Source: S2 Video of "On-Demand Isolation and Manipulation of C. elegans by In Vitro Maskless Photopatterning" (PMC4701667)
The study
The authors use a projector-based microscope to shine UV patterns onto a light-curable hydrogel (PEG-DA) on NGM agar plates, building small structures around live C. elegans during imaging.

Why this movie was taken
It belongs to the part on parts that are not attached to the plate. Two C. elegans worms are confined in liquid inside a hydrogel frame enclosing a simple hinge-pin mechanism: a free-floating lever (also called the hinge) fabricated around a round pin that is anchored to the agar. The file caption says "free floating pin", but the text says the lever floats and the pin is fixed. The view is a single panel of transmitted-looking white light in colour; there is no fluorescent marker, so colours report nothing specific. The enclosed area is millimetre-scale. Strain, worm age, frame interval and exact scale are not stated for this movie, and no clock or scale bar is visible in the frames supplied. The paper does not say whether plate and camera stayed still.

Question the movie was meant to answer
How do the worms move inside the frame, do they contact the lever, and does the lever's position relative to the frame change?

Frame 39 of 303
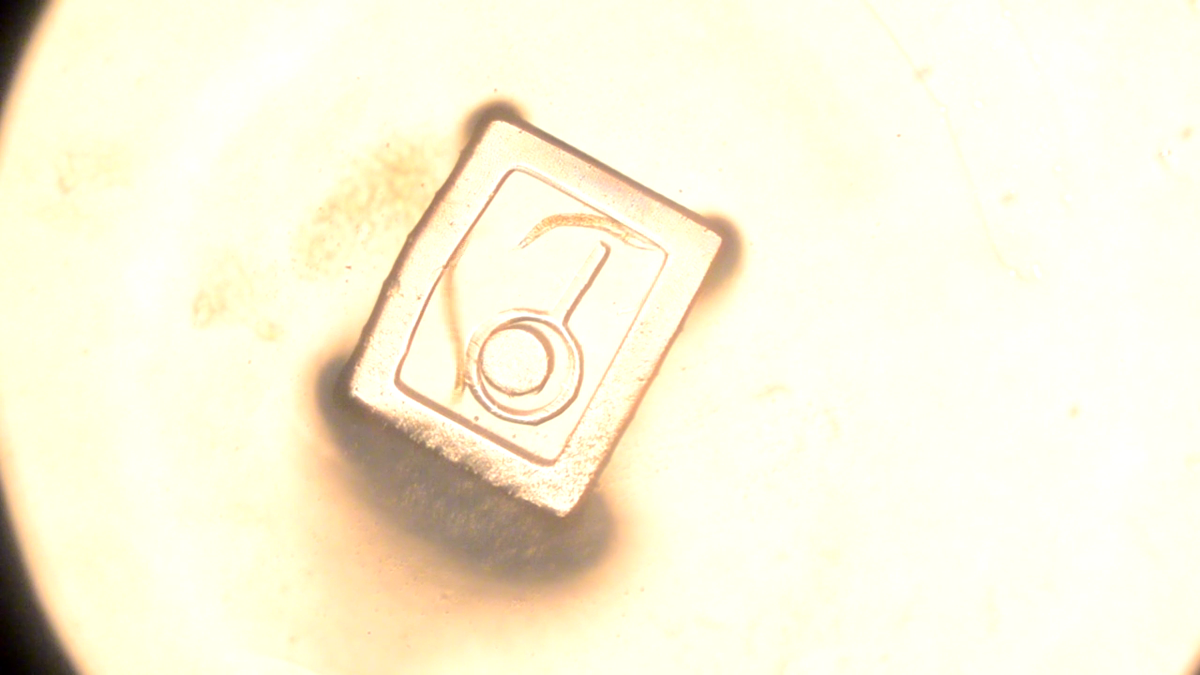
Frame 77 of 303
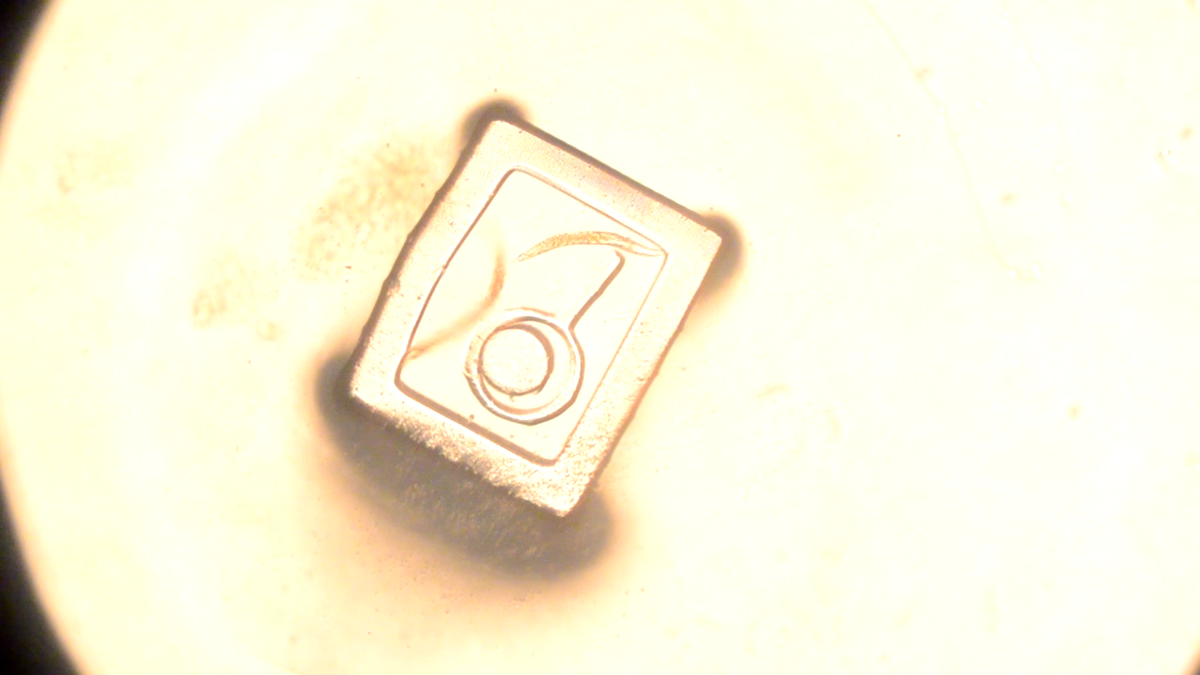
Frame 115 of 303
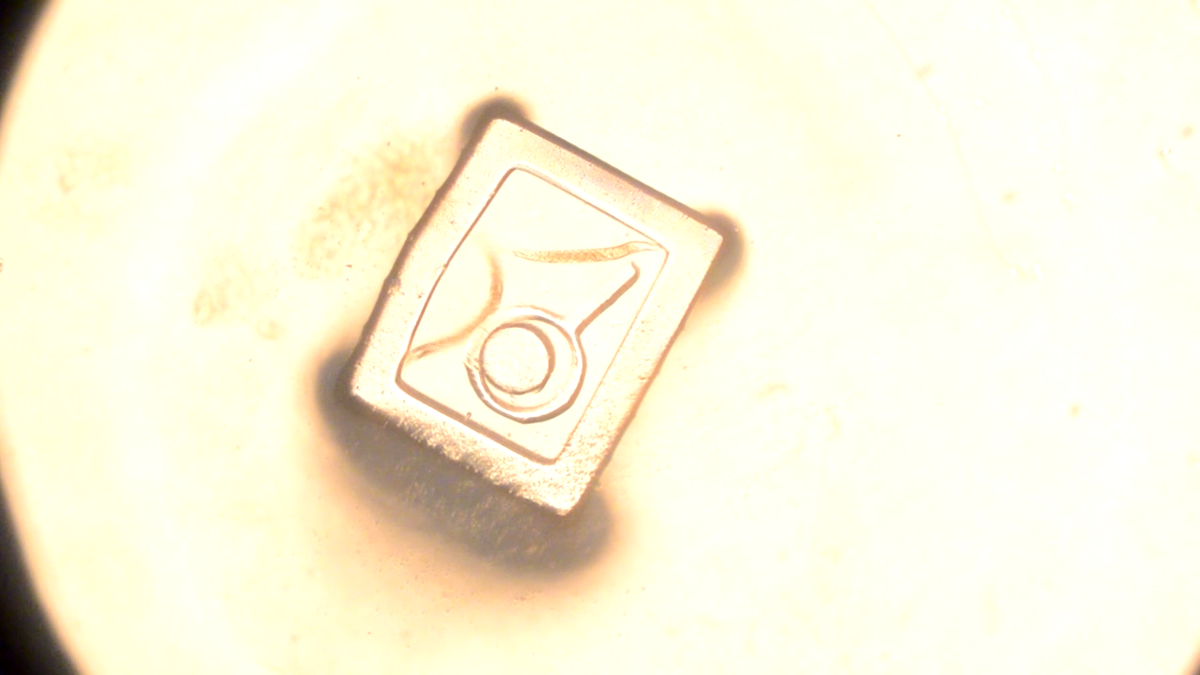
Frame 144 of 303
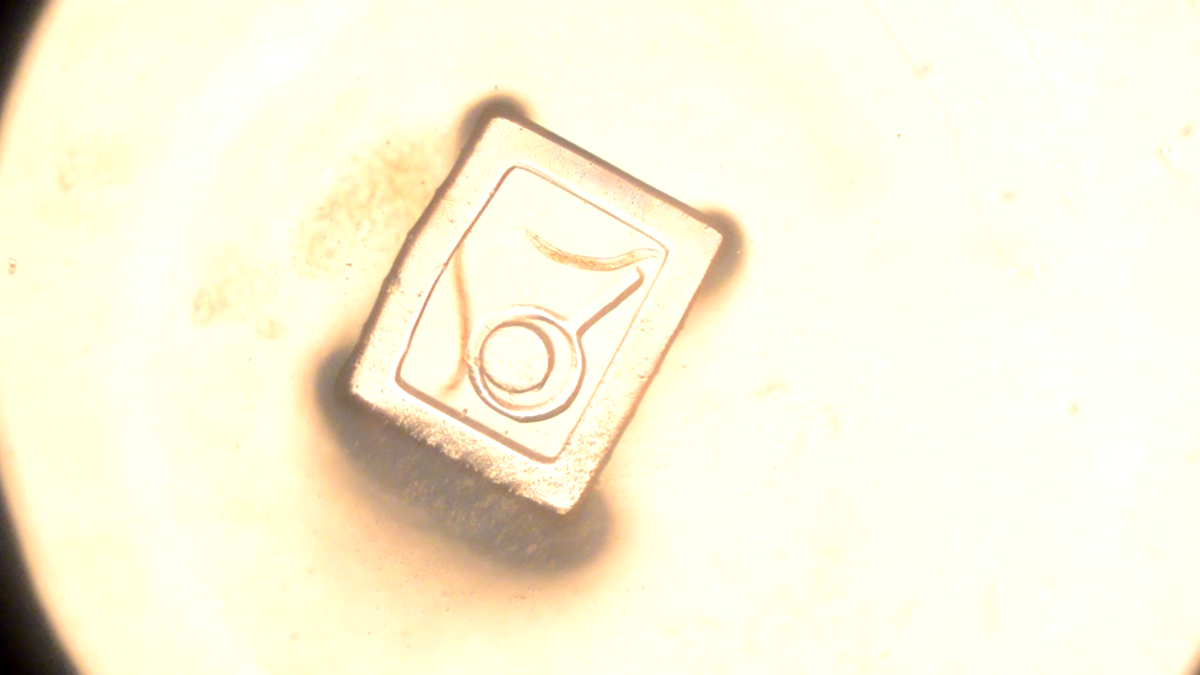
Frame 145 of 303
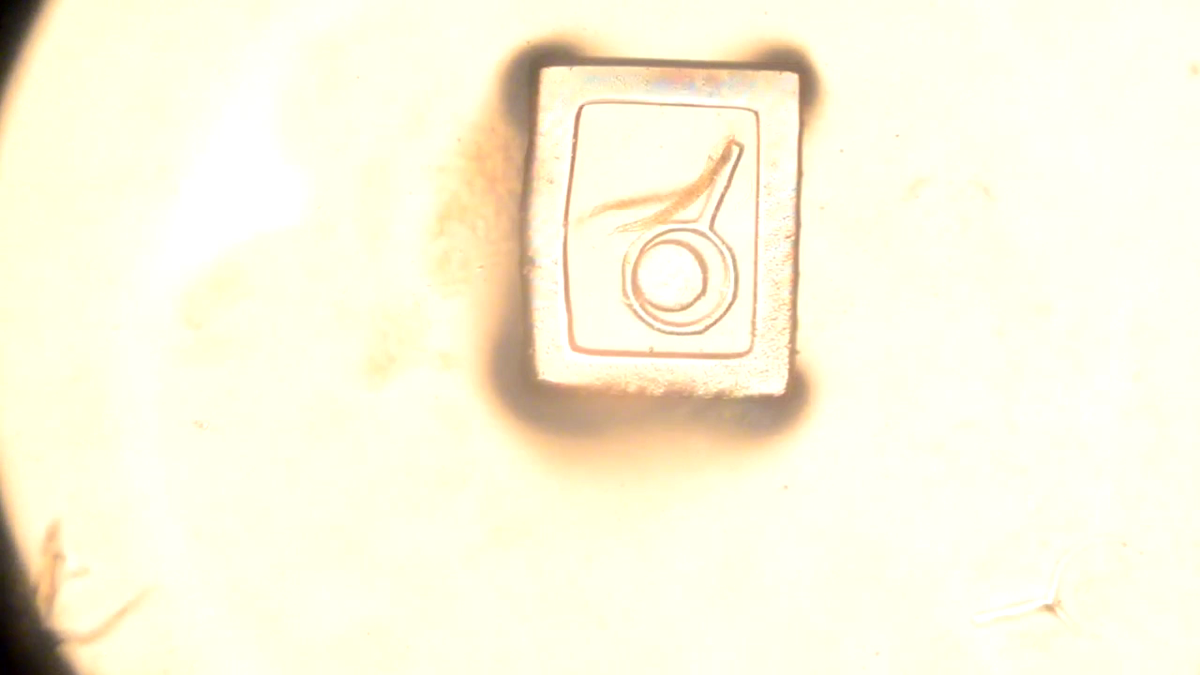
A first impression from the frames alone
The swimmer's travelling bend may roll the ring round like a traction drive. A push straight at a round ring passes through its centre and gives little torque, yet the arm turns in one direction once per beat while the swimmer's bow meets the ring rather than the arm (near 44, 61, 77, 95, 113-115, 130). The new bend starts at the body end by the corner and spreads toward the short wall. A swimmer's thrust drags its surroundings along with its wave. Drag in that direction on this side of the ring would turn the arm toward the opposite long wall, which is the turn seen. The notes offer pressing or flow against the arm. A tangential drag from the wave predicts the direction as well as the timing, but sideways flow against the arm could do the same.

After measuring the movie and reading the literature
A swimming worm clicks a gel ring round
In this one movie a worm's bend slides along a loose gel ring and turns it a few degrees late in each contact, but the movie cannot show whether the bend drags the ring round or, as the authors say, the worm wedges against the wall and pushes it.

The test that would decide this finding came out indeterminate. Dragging requires the body surface at the contact to move along the rim in the turning direction. Measured by arc length from the leading end it correlates positively with turning (rho 0.50), from the trailing end negatively (-0.47), and normalised hardly at all (0.11; 31 contact frames). The body ends blur, so this movie cannot settle it. The other needed tests, an armless ring, beads, or a reversed wave, cannot be run.

What is seen is firm but narrow: one worm, one lever, eight beats. The arm sits on plateaus and steps clockwise once per beat, from 57.5 to 39.5 degrees, in 6 of 8 beats, while the wall angle stays within about half a degree. The body touches the ring, not the arm, and the contact slides about 60 degrees round the rim. Early contact turns the ring slightly backwards or not at all in 8 of 8 beats; late contact turns it clockwise in 6 of 6 beats that have such frames; with the body well clear it stays nearly still in 8 of 8. About 6 degrees accrue while the body is just leaving the ring, which may be blur, thresholding or flow.

The authors say that the worm wedges between wall and hinge and straightens, pushing the hinge 'up and around the pin'; Fig 4c draws a curved arrow along the rim. At onset the trailing end is at the wall in 5 of 6 stepping beats, and later the leading end reaches the wall while the body straightens. This favours their account. Against it, wall and ring are touched together in only 10 of 24 fast-turning frames.

Flow on the arm is less likely: near the ring the body sweeps fastest while the arm is still, and the arm does not swing back afterwards. Farther out the relation is weak or slightly positive, so flow is not excluded. Rolling around the pin is too small.

In beats 1-2 the ring was kicked backwards 2-3 degrees and returned, with no net turn. Backward kicks grow with sideways shift of the loose ring (Pearson 0.90, eight beats, two large ones dominating). That seating on the pin makes later turning one-way is inference; the second worm may also limit backswing.

No other movie has a movable part in the frames viewed. Pushing off fixed posts is known (PMC2430527). The main result is in the source paper; only the phase detail and the two beats without net turn are added.

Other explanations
1. Traction by the travelling bend (the finding), about 25%. For: contact slides in the turning direction; the ring centre moves <=0.5 px in 72-79 while the arm turns about 3.5 deg, so the step is nearly pure rotation. The decisive test, body-surface velocity along the rim, is indeterminate: with arc length counted from the leading end rho=+0.50, from the trailing end -0.47, normalised +0.11 (n=31 frames). Mean velocity over turning frames is CW in 6 of 6 beats with the first anchor, 0 of 6 with the second and 3 of 6 with the third. My earlier head-anchored support therefore does not stand. Also against: no turning in early contact.
2. Flow on the arm, about 15%. Against: the body front sweeps fastest while the arm is still (70-73, 107-110, 126-128; rho 65 px, lag-0 r -0.77) and the arm does not swing back as the body withdraws. Other radii are less clear: at rho 95 px r is about 0, at 105 px +0.25. For: the fastest turn (1.9 deg, 114-115) falls at release, during a second sweep. No beads, so not excluded.
3. Ring rolling round its pin, under 5%: centre motion in 72-79 would give about 0.6 deg, not 3.5 (geometry inferred).
4. Second worm pushing the arm tip, about 5%: the tip leaves that worm during steps. It may stop backswing, touching near 56, 70, 84 and 107, but step 3 had no visible touch.
5. Drift: excluded.

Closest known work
PMC4701667 (source; passages and Fig 4 opened): same event, per-beat CW steps, ring contact and an up-and-around push. Left as new: only phase within the beat and the two beats without net turn.
PMC2430527 (passages opened): swimming worms push off fixed posts each half cycle; same body-post contact, but there the worm moves and the post does not.
PMC11258250, PMC8185098, PMC9391431 (search listing only): one-way ratchet gears on vibrated beds, no animal.
No paper on a nematode turning a pinned ring was found in searches of titles and abstracts.

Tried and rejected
- Head-anchored surface velocity as evidence for traction: the sign reverses when anchored at the other end.
- A rim-to-body speed ratio (a tenth to a fifth), dropped for the same reason.
- 'Rotation begins 13-25 px from either wall', dropped: it considered only the leading end; the trailing end is at the wall at onset in 5 of 6 beats.
- Arm-tip gap to worm 2 by column profile: about 4 px whether touching or not, unusable.
- Pawl by worm 2 as necessary: step 3 without visible touch.
- After the cut: geometry and plate position differ; not measured.

